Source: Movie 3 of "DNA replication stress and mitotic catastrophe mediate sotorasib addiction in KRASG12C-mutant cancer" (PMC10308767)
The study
The authors grew KRAS G12C-mutant human cancer cell lines in rising doses of the KRAS G12C inhibitor sotorasib until they grew in 5 µM drug, then compared these resistant cells with the drug kept in the medium or taken away.

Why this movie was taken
It is the drug-present condition of a live-imaging pair. The cells are H23-SR, the sotorasib-resistant subline of the human lung cancer line NCI-H23, cultured with 5 µM sotorasib; a companion movie films the same subline after 13 days without drug. Single panel, transmitted light (it looks like phase contrast), grey scale, with no fluorescent marker described. The cells were kept at 37 °C and 5% CO2 on an inverted microscope. One image was taken every 10 min; the clock printed at lower left runs from 0 to 390 min over 40 frames. Scale bar 50 µm.

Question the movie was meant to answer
How do H23-SR cells behave and divide while sotorasib is present?

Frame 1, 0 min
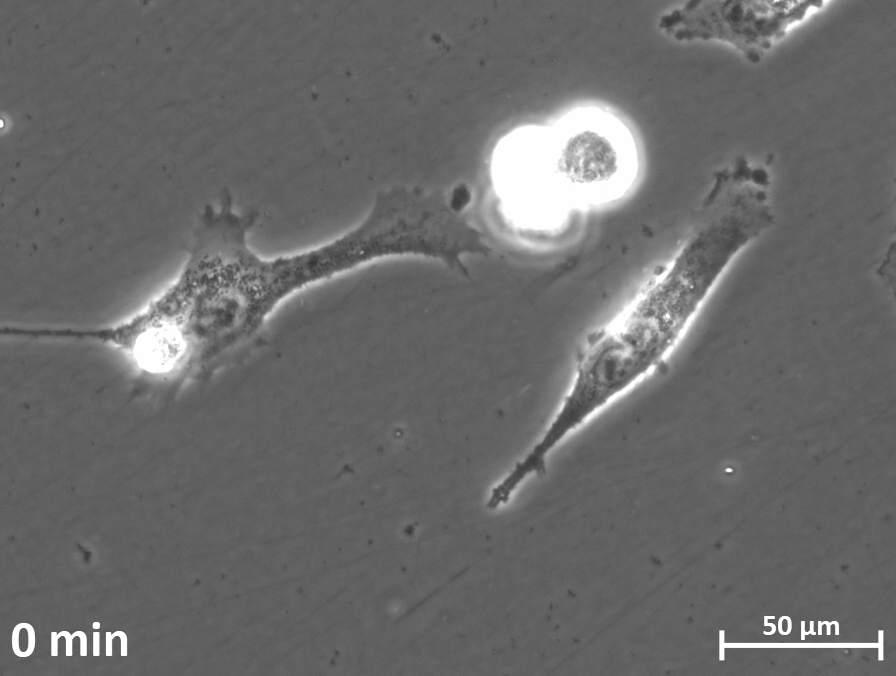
These are lung cancer cells whose growth signalling starts at KRAS G12C, a mutant GTPase that stays GTP-loaded too long and drives RAF–MEK–ERK output. Sotorasib bonds covalently to the mutant cysteine in GDP-bound KRAS and traps it there, which in sensitive cells lowers ERK activity and stalls the cycle in G1. H23-SR cells were selected to grow despite 5 µM drug, so they must keep enough signalling, through KRAS or around it, to spread, move and divide. The movie tests how well they do so with the drug present, and the companion film tests what happens once it is withdrawn.

At the start, two sparse cells are well attached and polarised. One is a spindle roughly 140 µm long, with a broad, thin lamella at one end, a narrow tail at the other, and a nucleus with dark nucleoli nearer the tail. The other sends out a fan-shaped protrusion opposite a long, thin process, and a small refractile body sits on it, perhaps a dead-cell remnant. Between them, a lobed cluster of rounded, strongly refractile cells has little adhesion. These could be in mitosis, just divided, or detached and dying; one frame cannot decide, but respreading would favour division.

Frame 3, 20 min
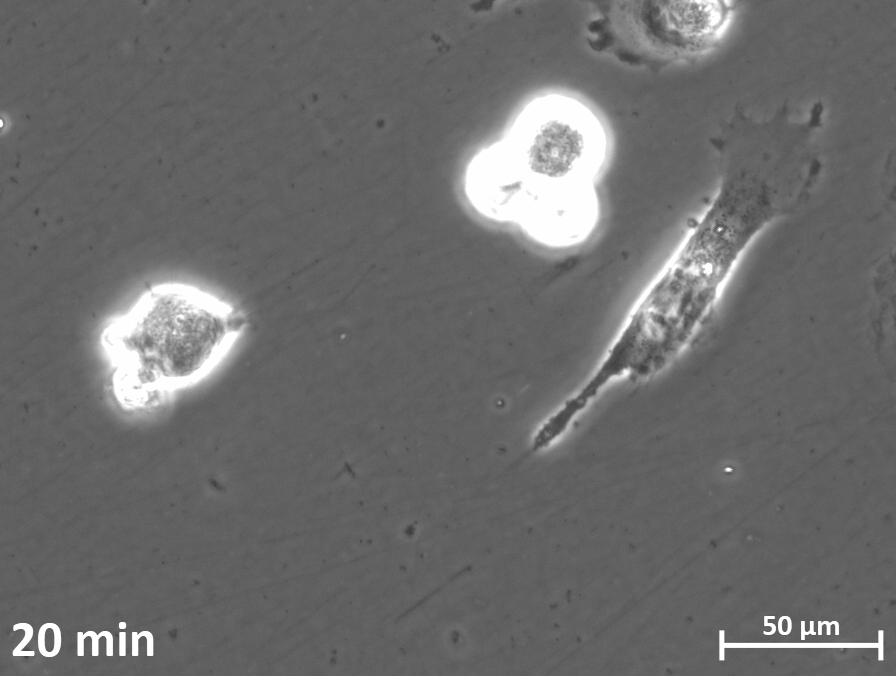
The cells under sotorasib are remodelling their adhesions and actomyosin within minutes. The fan-bearing cell lets go at both ends: its fan collapses to a narrow process by 10 min, and by 20 min the long opposite process is gone too, leaving a compact, refractile body with a remaining pointed attachment and faint strands, probably retraction fibres, along its former path. Loss of adhesion plus RhoA–myosin contraction would explain this speed. Mitotic entry is one possible cause, but interphase cells that lose part of their adhesion round by a similar actomyosin route (PMC10165398), and early death would also look similar; no chromosomes or furrow are visible.

The spindle cell migrates instead. Its front lamella narrows by 10 min while its rear briefly broadens, then a wide lamella re-forms at the original front, and the tail and nucleus advance about 20 µm in all. Polarity thus survives the pause, probably through renewed Rac-driven actin assembly.

The rounded cluster shifts and turns but has not respread. It now shows three lobes, one about 35 µm across with its halo and two about 26 µm, each close to half the volume of the large one. Two fresh sisters beside a larger, perhaps mitotic, neighbour would fit, but no division was seen.

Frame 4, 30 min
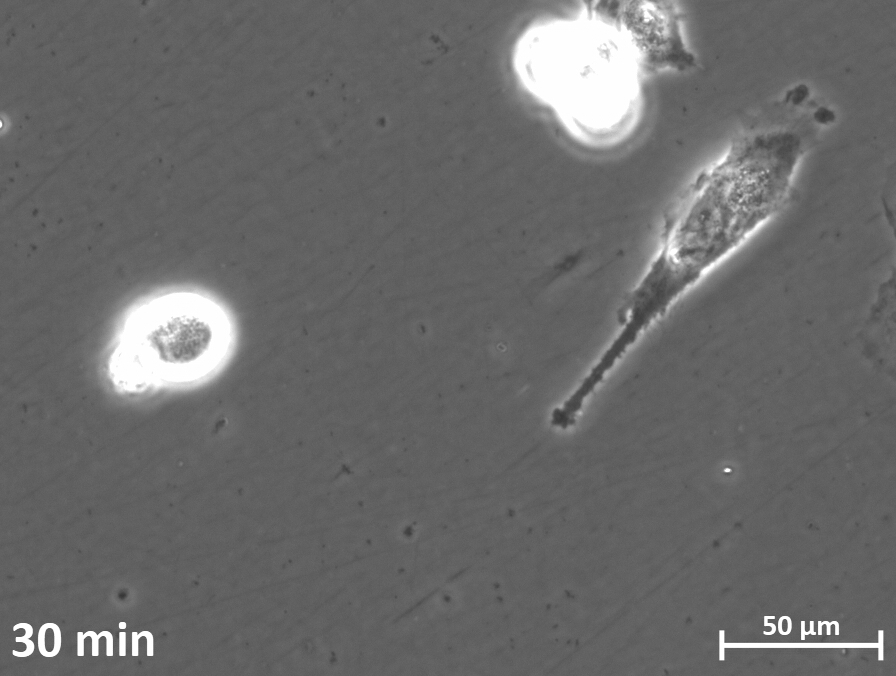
The cell that lost its fan has now rounded up fully: its last pointed attachment is gone and it forms a smooth oval, with the small refractile body still stuck to its side. Rounding over about 30 min without obvious blebbing favours mitotic entry, in which cells generally dismantle focal adhesions and stiffen the cortex with RhoA–myosin II. No metaphase plate or furrow is visible, so this remains probable.

The spindle cell moves its bulk rather than its front. Its nucleus-containing body advances roughly 30 µm into the former lamella, whose leading edge barely advances and thins between two dark, probably anchored tips. The tail tip follows only about 10 µm, so the tail stretches. Rear contraction probably pushes the body forward before tail adhesions release.

The cluster shifts about 30 µm as a unit to touch the cell above. That is fast for rounded cells to crawl, so they were probably drifting or being pulled. They have still not respread, which leaves their fate open.

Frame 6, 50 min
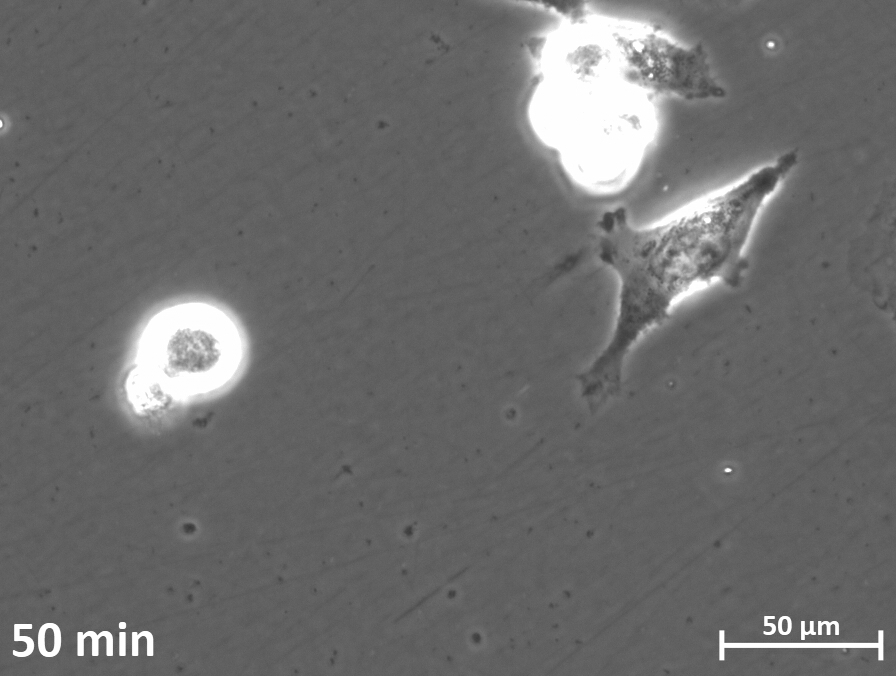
The migrating spindle cell has lost its polarity and is building a new front where its tail was. By 40 min its tail retracts more than 20 µm, completing the rear release expected after the forward body movement, while its leading lamella shrinks to a narrow stalk with a small flared tip. By 50 min that stalk has itself pulled back nearly 30 µm, the old tail has spread into a flared foot, and a new sheet has opened along one flank, ending in two dark, probably anchored tips. The nucleus shifts back about 15 µm toward this side. Rac-driven actin assembly has probably moved to the former rear as RhoA–myosin contraction took over the old front. The earlier persistence was therefore temporary.

The lone rounded cell becomes more circular and shows no furrow or respreading, consistent with a pre-anaphase hold but not proof of mitosis. The refractile cluster, still rounded, advances together with the spread cell it touches, making adhesion and towing more likely than free drift.

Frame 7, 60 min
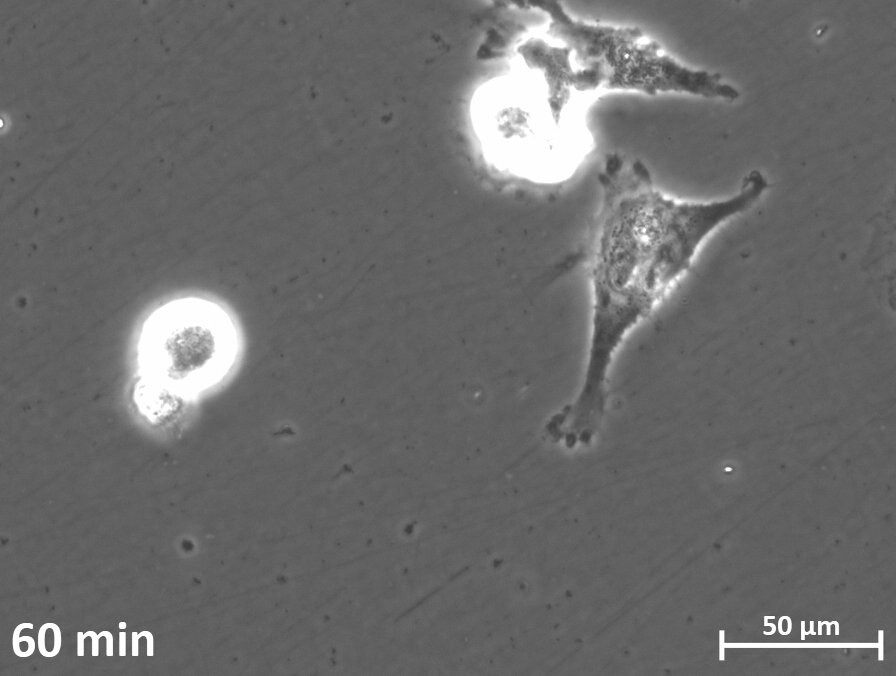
The spindle cell has carried its reversal through and now pulls in three directions. Its old front is still losing, retracting about 14 µm to a thin arm with a curled tip. The foot at the former tail extends about as far and ends in several dark, probably adhesive pads. The flank sheet swings nearly 20 µm to lie almost against the refractile cluster, and the nucleus follows by a similar distance. Competing Rac-driven fronts probably share the work while actomyosin tension keeps the edges between them concave. The resistant cell therefore stays highly contractile and motile in sotorasib, although this does not reveal its ERK activity.

The cluster shifts about 20 µm and rearranges, with a spread, dark process now wedged among its lobes. Either the attached neighbour has been uncovered or a rounded cell has begun respreading; the frames do not separate these.

The lone round cell remains rounded without a furrow, so its suspected mitosis is still unproven.

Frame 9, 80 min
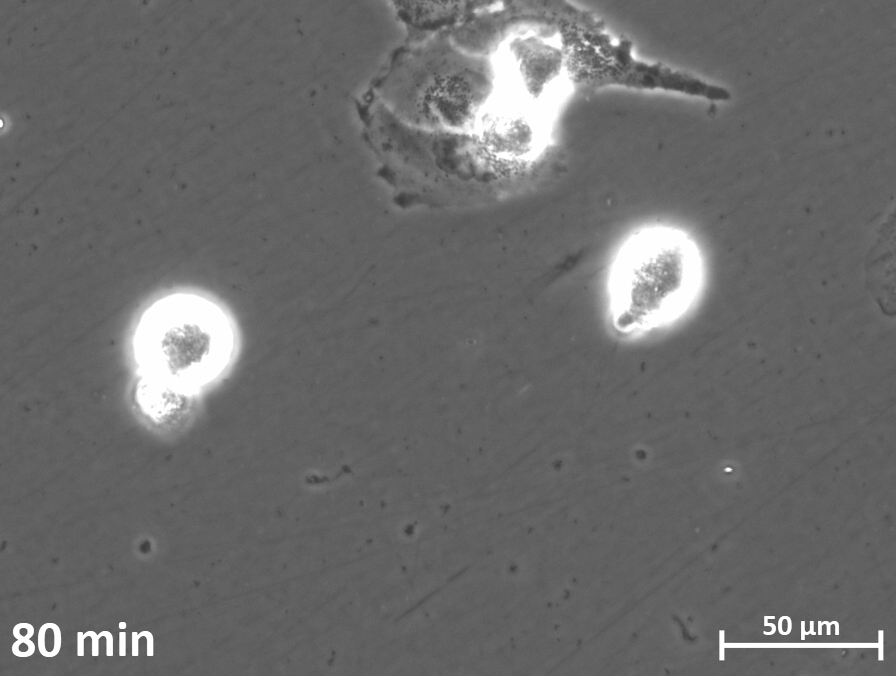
The spindle cell has now let go of the substrate and rounded up, as the lone cell did earlier. By 70 min its two upper arms have pulled in and its body has thickened, while the remaining tail reaches about 10 µm farther but thins. By 80 min that tail has withdrawn roughly 50 µm, leaving a compact, refractile cell with one blunt knob. Adhesion release plus RhoA–myosin contraction probably drives this. Mitotic entry is plausible, and some of the earlier arm retraction may have been its prelude, but no chromosomes are resolved.

The cluster does the reverse: thin sheets appear beneath it by 70 min and reach some 35–40 µm past it by 80 min, with granular cell bodies and a visible boundary between them. At least one rounded cell has probably respread, so wholesale death is unlikely; post-mitotic respreading fits, though division itself was not seen. Two refractile lobes remain.

The lone round cell has held its shape for about 50 min, without a furrow.

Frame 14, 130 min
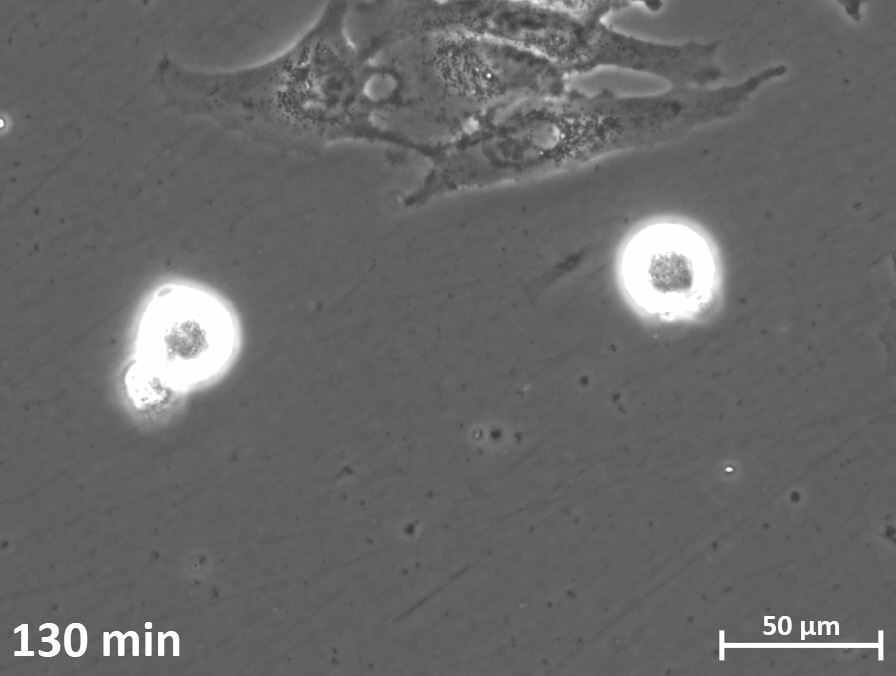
The clustered cells have finished re-adhering and now behave as ordinary migrating cells in sotorasib. The last strongly refractile lobes flatten by about 100 min, revealing granular cytoplasm and nuclei, so the cluster was viable. At least three newly spread cells replace its three lobes. Daughters spreading after mitosis is the best reading for the two smaller ones, although their division was missed; the larger one may have respread without dividing. The cells then pull apart: one sends a pointed front about 60 µm outward, while the lower cell elongates the opposite way, fastest between 90 and 100 min. Gaps open between them but strands still join them, probably through cell–cell adhesions under actomyosin tension, and one gap shrinks again by 130 min.

The former spindle cell withdraws its last knob by 90 min and stays round for 40 min, which strengthens the case for mitosis. The other rounded cell, now held about 100 min, bulges at one pole at 130 min. This could be cortical blebbing near anaphase or early death; neither cell has furrowed, so completed division under drug remains unproven.

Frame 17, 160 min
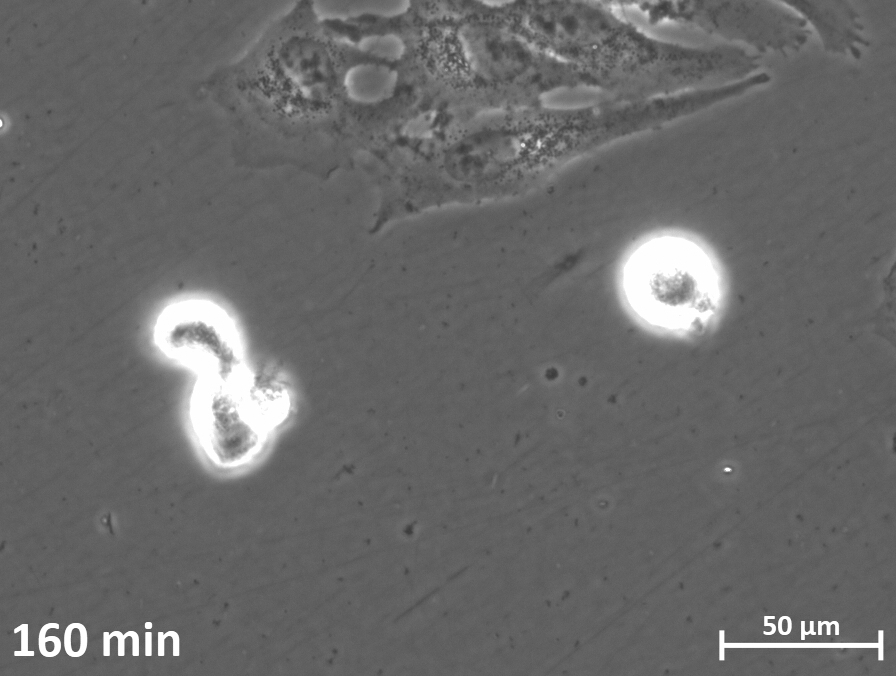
One resistant cell now divides with sotorasib present, making its long rounding mitotic rather than a sign of death. It stays round through 150 min, then by 160 min a narrow waist separates two smooth, similar-sized lobes. The spindle has probably separated the chromosomes and directed RhoA to the equator, where an actomyosin ring constricts the cell. Dark cytoplasm still seems to run through the waist, so abscission is not shown. The bulge at 130 min was gone by 140 min, so it was neither the start of anaphase nor lethal blebbing. The roughly two-hour hold is long for a human mitosis, perhaps because the spindle checkpoint waited for slow chromosome attachment; this movie cannot tie that to the drug.

The other rounded cell, round for about 80 min, still lacks a furrow. From 130 min a small granular patch roughens one side of its margin, either local blebbing or adherent debris, while the rest of the cell stays smooth and round; this does not resemble the cell-wide blebbing of apoptosis.

Between 150 and 160 min, the spread group pushes a thin lamella into the concave edge between two cells, probably by Rac-driven actin assembly.

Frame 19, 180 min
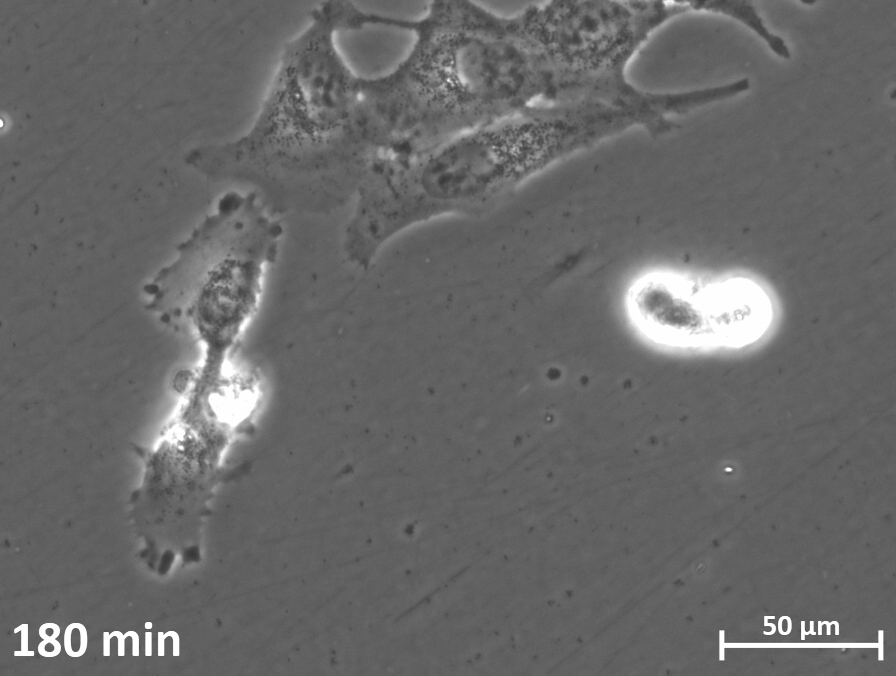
Both mitotic cells are now dividing under sotorasib, at successive stages. The first to furrow has left mitosis: by 170 min its two daughters flatten and send out dark-tipped, probably adhesive lobes, and by 180 min they spread apart, stretching the pair from about 55 to 120 µm. Falling Cdk1 activity probably allows integrin adhesions and Rac-driven actin to return, and the outward traction pulls on the bridge. That thin, dark bridge still joins them, so abscission is not complete. The upper daughter shows a probable re-formed nucleus and reaches the lamella of the spread group.

The former spindle cell, still round at 170 min, elongates to about 47 µm by 180 min, with a deeper indentation on one side. Anaphase elongation and an unevenly closing RhoA–actomyosin ring fit this, confirming that its rounding, held about 90 min, was mitotic.

In the spread group, two neighbouring gaps become one and a narrow gap nearly closes, while another opens widely, so junctions keep remodelling under tension.

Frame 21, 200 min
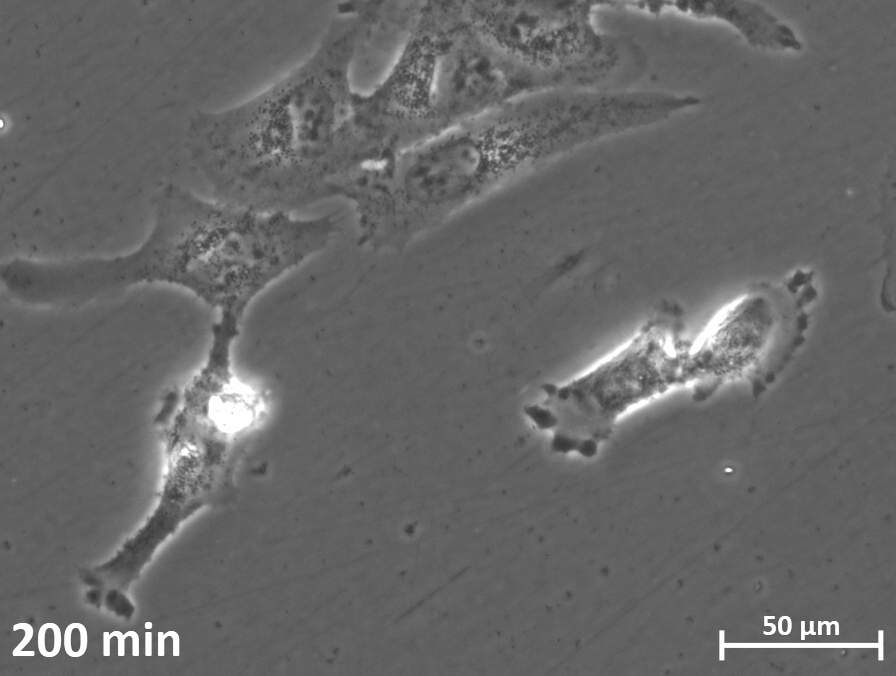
The second division has now passed from furrowing to daughter-cell spreading, so two resistant cells have divided into two attached daughters each under 5 µM sotorasib. By 190 min the daughter nearer the spread group's lower cell has flattened onto dark-tipped, probably adhesive lobes while its sister is still rounded. By 200 min both have spread, lengthening the pair from about 47 to 100 µm, with a narrow waist still joining them. As in the first pair, adhesion returns within 20 min of late constriction, well before any visible abscission.

The first pair's daughters are already repolarising as interphase migrators. The upper one flattens, then throws an arm about 40 µm outward between 190 and 200 min, probably by Rac-driven actin assembly, while the lower one narrows into a process with dark pads. Their bridge persists, so mitotic exit and motility evidently do not wait for separation.

In the spread group, the strand closing one gap is lost from view and one cell's pointed arm retracts about 15 µm.

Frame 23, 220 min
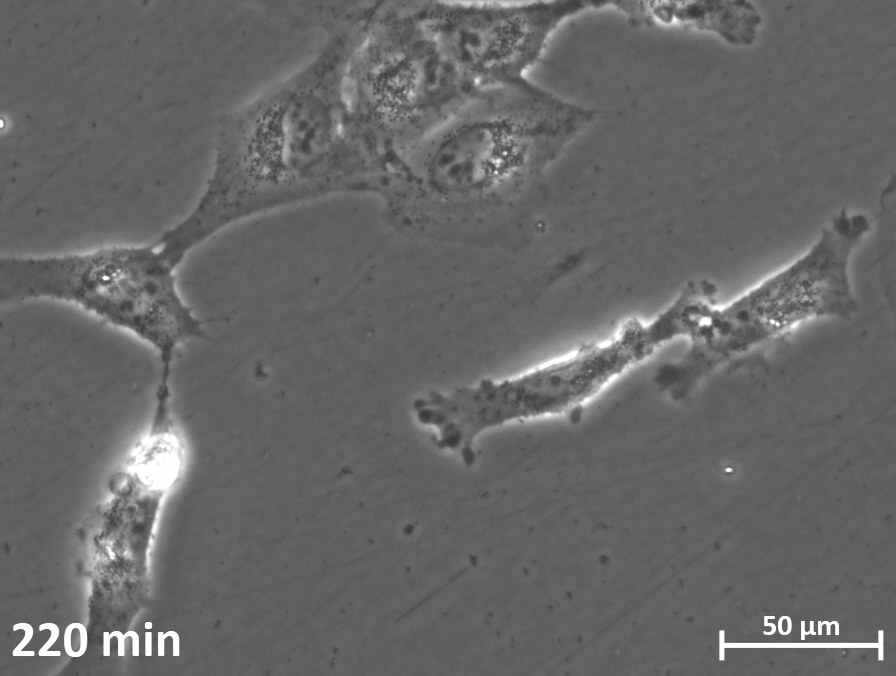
Both newborn pairs are still pulling apart under sotorasib, and the first is closer to abscission. Its bridge is still thick at 210 min, but by 220 min it has drawn out into a beaded thread about 25 µm long. Opposed daughter traction is probably thinning it as the cytokinetic machinery matures. A dark knot midway may be the midbody, where ESCRT-III generally completes the cut, but phase contrast cannot identify it, and the thread is unbroken. The lower daughter moves outward carrying the refractile body, so that body remains attached debris or a dying remnant.

The second pair lengthens from about 100 to 150 µm. A narrow bridge opens by 210 min, then adhesive lobes spread beside it by 220 min.

The spread group closes a cleft between two cells, while its lower cell withdraws a pointed arm by about 30 µm and broadens over a thin lamella. Another member stays tethered to the first pair's upper daughter by a tapering process as that daughter moves away, so new contacts bear tension.

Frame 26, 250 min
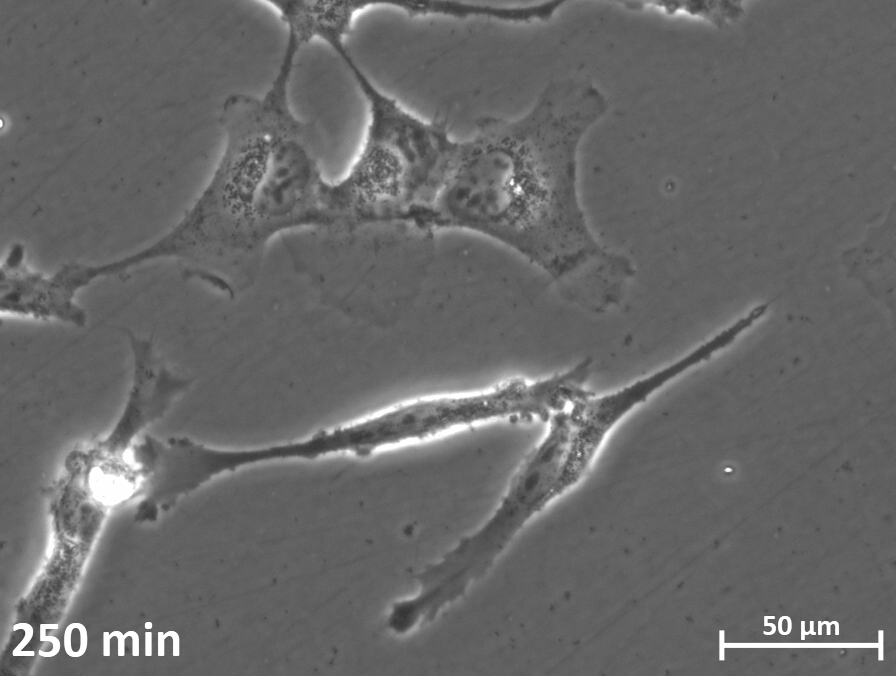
The first newborn pair has now come apart under 5 µM sotorasib. A fine thread still joins its daughters at 230 min, but by 240 min a clear gap separates them. ESCRT-III-mediated abscission is the likely cause, although rupture under traction would look alike. Near the former bridge, the lower daughter sprouts a small lamella, then an arm that forks by 250 min.

The second pair is repolarising while still connected. One daughter extends its front about 85 µm, pausing at 230–240 min, and reaches the first pair's lower daughter at the refractile body. Its sister switches direction: its old front tapers into a tail while a side lobe grows over 100 µm and the cell body follows, probably as Rac-driven protrusion shifts there. The bridge thins, then shortens into a knot of contact, so their separation remains unproven.

In the spread group, a gap opens by 240 min and lengthens from about 25 to 45 µm, leaving two taut tethers to the upper cell. The lower cell broadens into a multi-cornered fan, so spreading and junctional tension coexist.

